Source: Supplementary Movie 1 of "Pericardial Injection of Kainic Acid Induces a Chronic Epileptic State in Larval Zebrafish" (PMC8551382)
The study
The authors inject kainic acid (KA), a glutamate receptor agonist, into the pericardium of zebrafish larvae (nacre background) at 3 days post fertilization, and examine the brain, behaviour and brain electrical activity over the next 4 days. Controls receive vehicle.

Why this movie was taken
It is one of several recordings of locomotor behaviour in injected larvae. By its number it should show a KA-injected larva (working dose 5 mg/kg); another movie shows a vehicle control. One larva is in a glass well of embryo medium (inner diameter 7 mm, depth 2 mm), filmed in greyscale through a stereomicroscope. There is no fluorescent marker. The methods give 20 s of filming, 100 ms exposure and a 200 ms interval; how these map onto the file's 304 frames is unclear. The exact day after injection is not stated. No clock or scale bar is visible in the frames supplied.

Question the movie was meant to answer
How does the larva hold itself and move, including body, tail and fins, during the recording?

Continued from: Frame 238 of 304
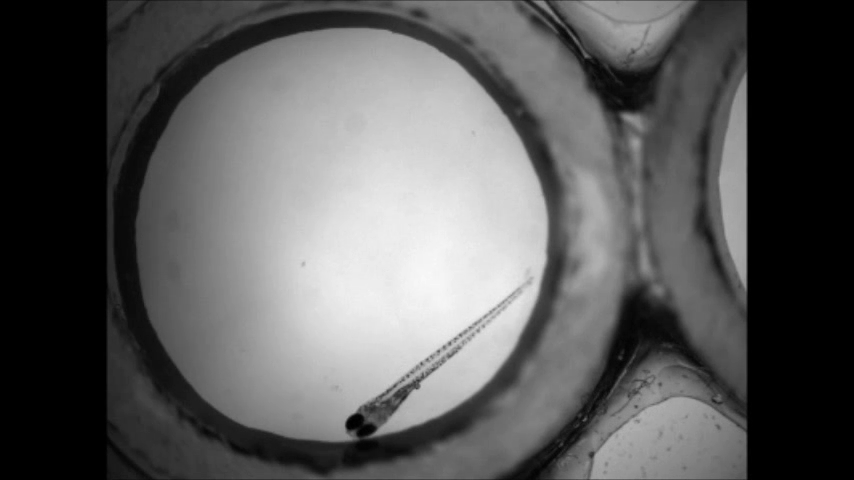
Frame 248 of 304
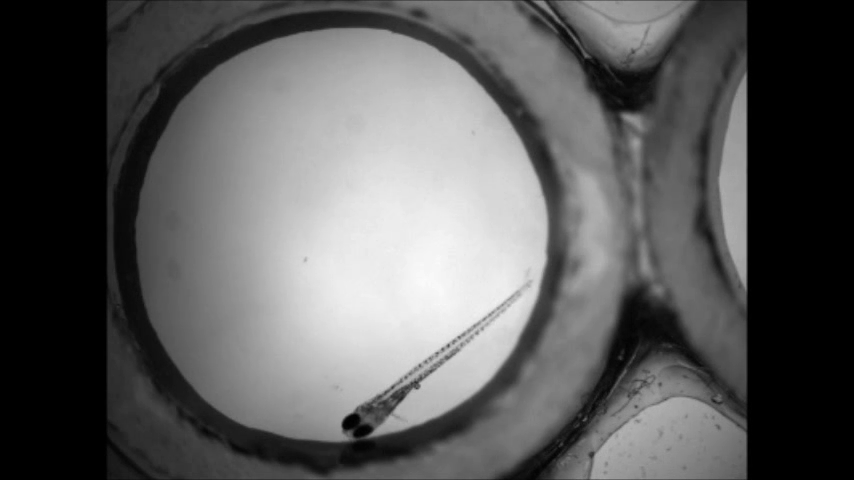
The larva ends its rest with the wall-side pectoral fin again, so fin motor drive reaches a visible level while trunk drive does not. The body is still for most of the interval; then, in the latest frame, the fin stands out and the larva slips forward by about 1.5% of its length, turning by roughly 1°. This abrupt step is much larger than the particle's drift at that moment and runs the other way, so the larva probably generated it. Its head moves away from the extended fin, as in the earlier fin-linked turn, which fits a fin push, although a brief, unseen tail beat could contribute.

The eyes also sit slightly farther apart and the trunk pigment rows lie about a tenth closer together, suggesting a small turn of the back upward. The partner fin cannot be made out, so a visible two-fin stroke may not be required for partial righting. Earlier corrections were lost once movement stopped; whether this one lasts is not yet clear.

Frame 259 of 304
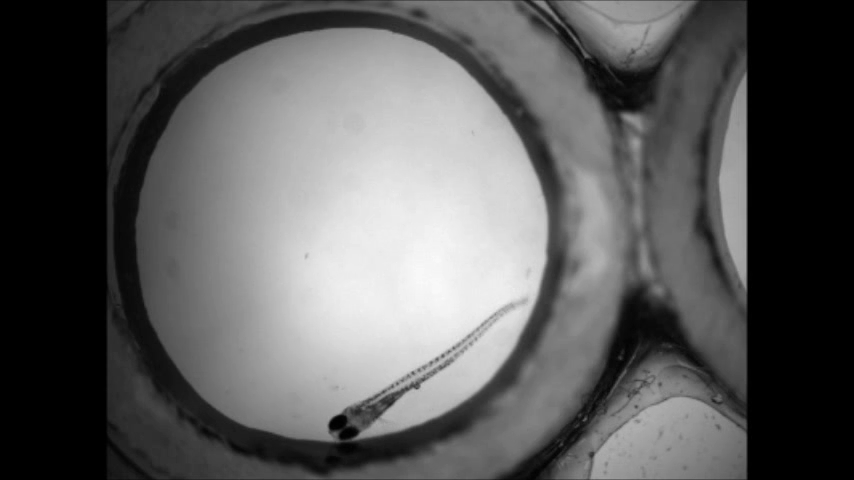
The larva turns its fin movement into another weak swim, again with the wall-side fin leading and trunk drive following. The fin stays out while the trunk is straight and changes angle as the snout slides slowly along the wall. Only then, about 0.6 s after the fin first extended, does the trunk form a shallow S, with the caudal tail bent toward the wall and its tip blurred. This third clear fin-first start supports separate recruitment of fin and trunk motor pools. Only the latest exposure catches the S, and no opposite beat is seen, so a rhythmic bout is not yet shown.

The larva advances about 6% of its length and turns a few degrees, about half of this before the clear bend, so fin thrust may contribute, although a brief tail beat could fall between exposures. The viscera still bulge toward the wall, so the roll is at best slightly reduced.

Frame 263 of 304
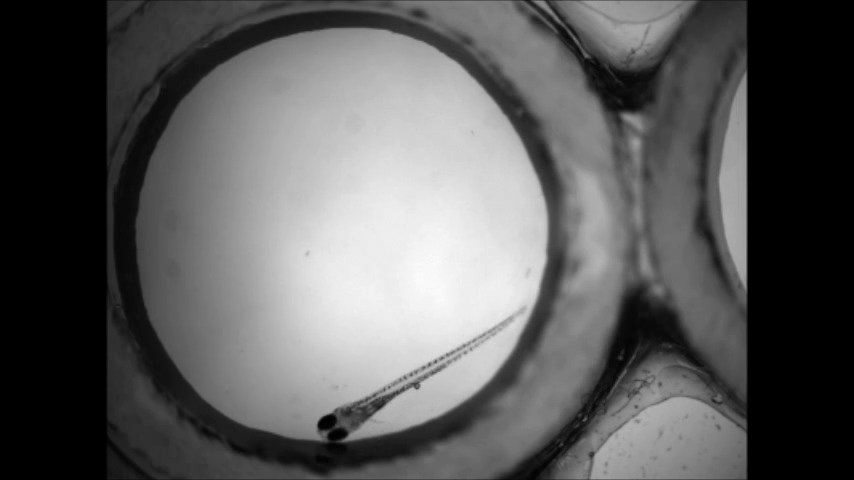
The larva's trunk drive fades within a few frames while it keeps gliding forward, so this looks more like a single weak stroke than a rhythmic bout. The S-shape largely flattens in one step, a slight bend lingers near the tail tip, and the trunk then straightens with no visible opposite bend. A fast beat could still have fallen between sampled frames. The larva advances in two small steps, about 5% of its length in all, and turns a few degrees along the wall.

The wall-side pectoral fin stays out at changing angles and is still extended once the trunk is straight, so fin motor drive again outlasts trunk drive. It may help produce the second step.

The eyes sit slightly farther apart and the visceral bulge narrows, suggesting partial righting, but the viscera still lie toward the wall and the partner fin is not clear. The round body stays still as the larva slides past, supporting its being resting debris.

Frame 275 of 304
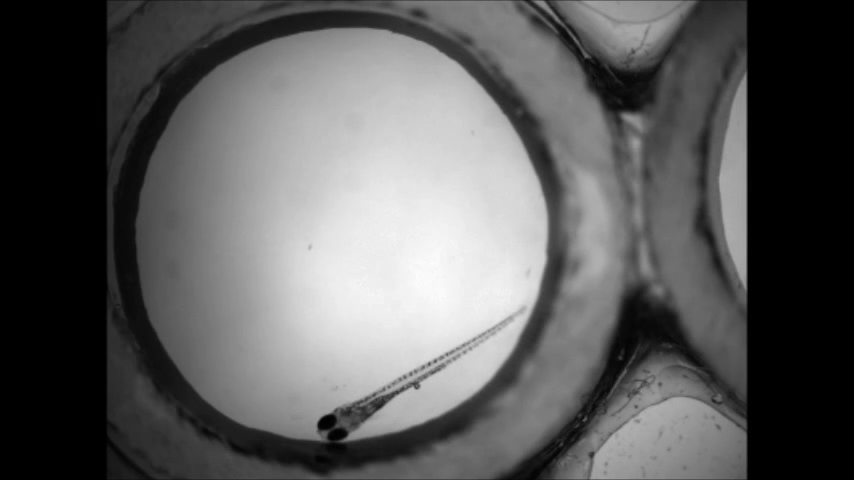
The larva goes back to rest, and fin drive again switches off after trunk drive. The wall-side pectoral fin is still faintly extended at the start, then can no longer be made out beside the body, so it has probably folded. The trunk and tail are straight throughout, with no opposite bend, twitch or sustained contraction in the sampled frames. This supports reading the last movement as a brief, weak stroke that ended without a rhythmic bout.

The head and tail tip keep their places while a free particle drifts slowly, so the wall or well floor probably still holds the larva against the flow.

The viscera remain toward the wall, and the eye spacing hardly changes. The slight righting that came with the stroke therefore neither progresses nor clearly reverses. After the earlier two-fin movement the larva tipped back gradually, so this rest may be too short to show whether the posture holds.

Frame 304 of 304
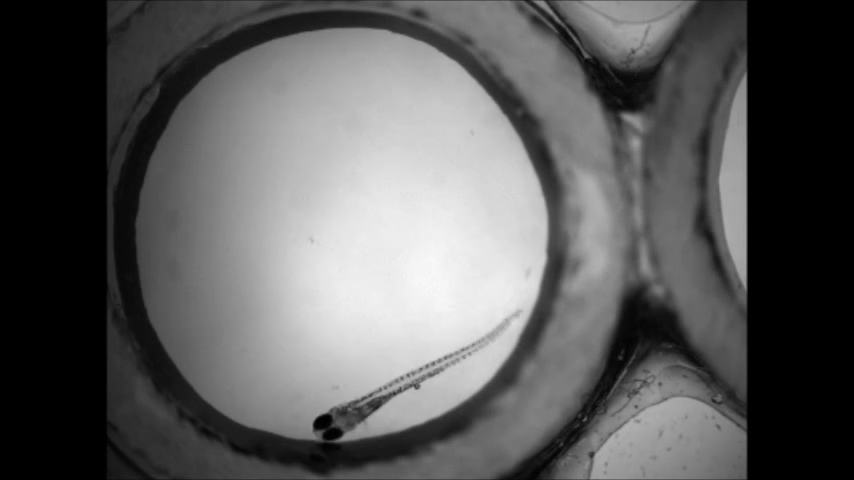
The larva ends its rest with another weak swim, so the recording closes with its motor circuit still able to start movement. It lies straight and still for most of the interval, then forms a shallow S with the tail tip turned toward the wall. In the latest frame the caudal tail bends the other way, away from the wall, and blurs slightly. This change of side fits alternating trunk drive better than the earlier single strokes, although the beat rate remains unresolved.

Faint projections on both sides, probably the two pectoral fins, appear with the first bend; only the wall-side one remains faintly visible at the end. No fin-first phase is seen this time, so that order is not fixed or was too brief to sample. The larva advances about 2% of its length.

The viscera stay toward the wall without clear righting. Across the movie, weak, intermittent movement coexists with a persistent roll and no visible convulsion; neither alone proves a KA effect.

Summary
Hindbrain commands drive spinal and fin motor pools; crossed inhibition lets trunk muscle bend alternately, and vestibular reflexes normally keep the back upward. Each exposure is stored three times in the file, so with the stated 200 ms interval the 304 frames span about 20 s, or 15 frames per second. The larva alternates rests with weak swims and fin movements. It swims gently from about 11 to 32, makes a short two-fin attempt with a single tail stroke at 62-71, turns with its wall-side fin at 95-104 and makes one shallow stroke at 140. It then slides passively back to where it was before that stroke. After resting to about 187 it swims more strongly at 188-206, rests until 247, then moves weakly at 248-263 and 299-304. Trunk bending switches sides in the stronger swims, so alternating drive survives. Overall the larva slides about three-quarters of a body length along the wall and turns roughly 75°. It stays partly rolled throughout, but the roll lessens during movement and deepens again in most rests.

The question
The movie partly answers it. The larva holds its trunk straight at rest (94, 184, 238) and partly rolled, with the viscera toward the wall. The pigment rows draw together in movement (62, 104, 194, 248) and spread again over one to three seconds of rest (71-92, 149-185, 209-245), so the back turns up briefly but never fully. The tail moves intermittently, mainly caudally, with side changes at 19-29, 194-206 and 299-304. The wall-side pectoral fin extends in every movement; its partner shows briefly at 62, 68, 191-194 and 299, and possibly at 140. No whirling, sustained contraction or convulsive twitching appears. Beat rate and the cause of the roll are unresolved. The larva in another movie of the study, whose treatment is not stated in the file, lies upright with an obvious swim bladder and makes fast, tail-smearing swims. One such comparison, without the injection day or brain recordings, cannot attribute these features to KA.

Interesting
1. The larva often moves its fin 0.2-0.6 s before its trunk (134-140, 188-191, 248-257) and keeps it out afterwards (32-53, 143, 206-209, 263-272). Fin motor neurons may have a lower recruitment threshold. Confidence is moderate, since fast beats may be missed and fin and tail start together at 11 and 299. High-speed video with paired fin and trunk motor nerve recordings would test it.

2. The larva tips back passively after each partial righting, and at 32-59, 107-119 and 263-275 the roll hardly changes while the wall-side fin is still visible. The fin may act as a prop, although in healthy larvae roll is corrected mainly by a body bend near the swim bladder, even without fins (PMC10006170). No swim bladder is visible here, so poor buoyancy could contribute alongside weak vestibular drive. Confidence in the tipping is high, in the prop and bladder ideas low. Side-view imaging and controlled tilting in open water, with controls and fin removal, would separate these.

3. The larva advances along the wall in one direction, with wall-side fin activity dominating. This could reflect lateralised motor drive, wall guidance or a partner fin hidden by the roll; healthy larval fins are thought to stir water for skin respiration rather than to give thrust (PMC4097112). Confidence in the direction is high, in a neural bias low. Many larvae in larger wells, filmed from two angles, would show whether the bias persists.

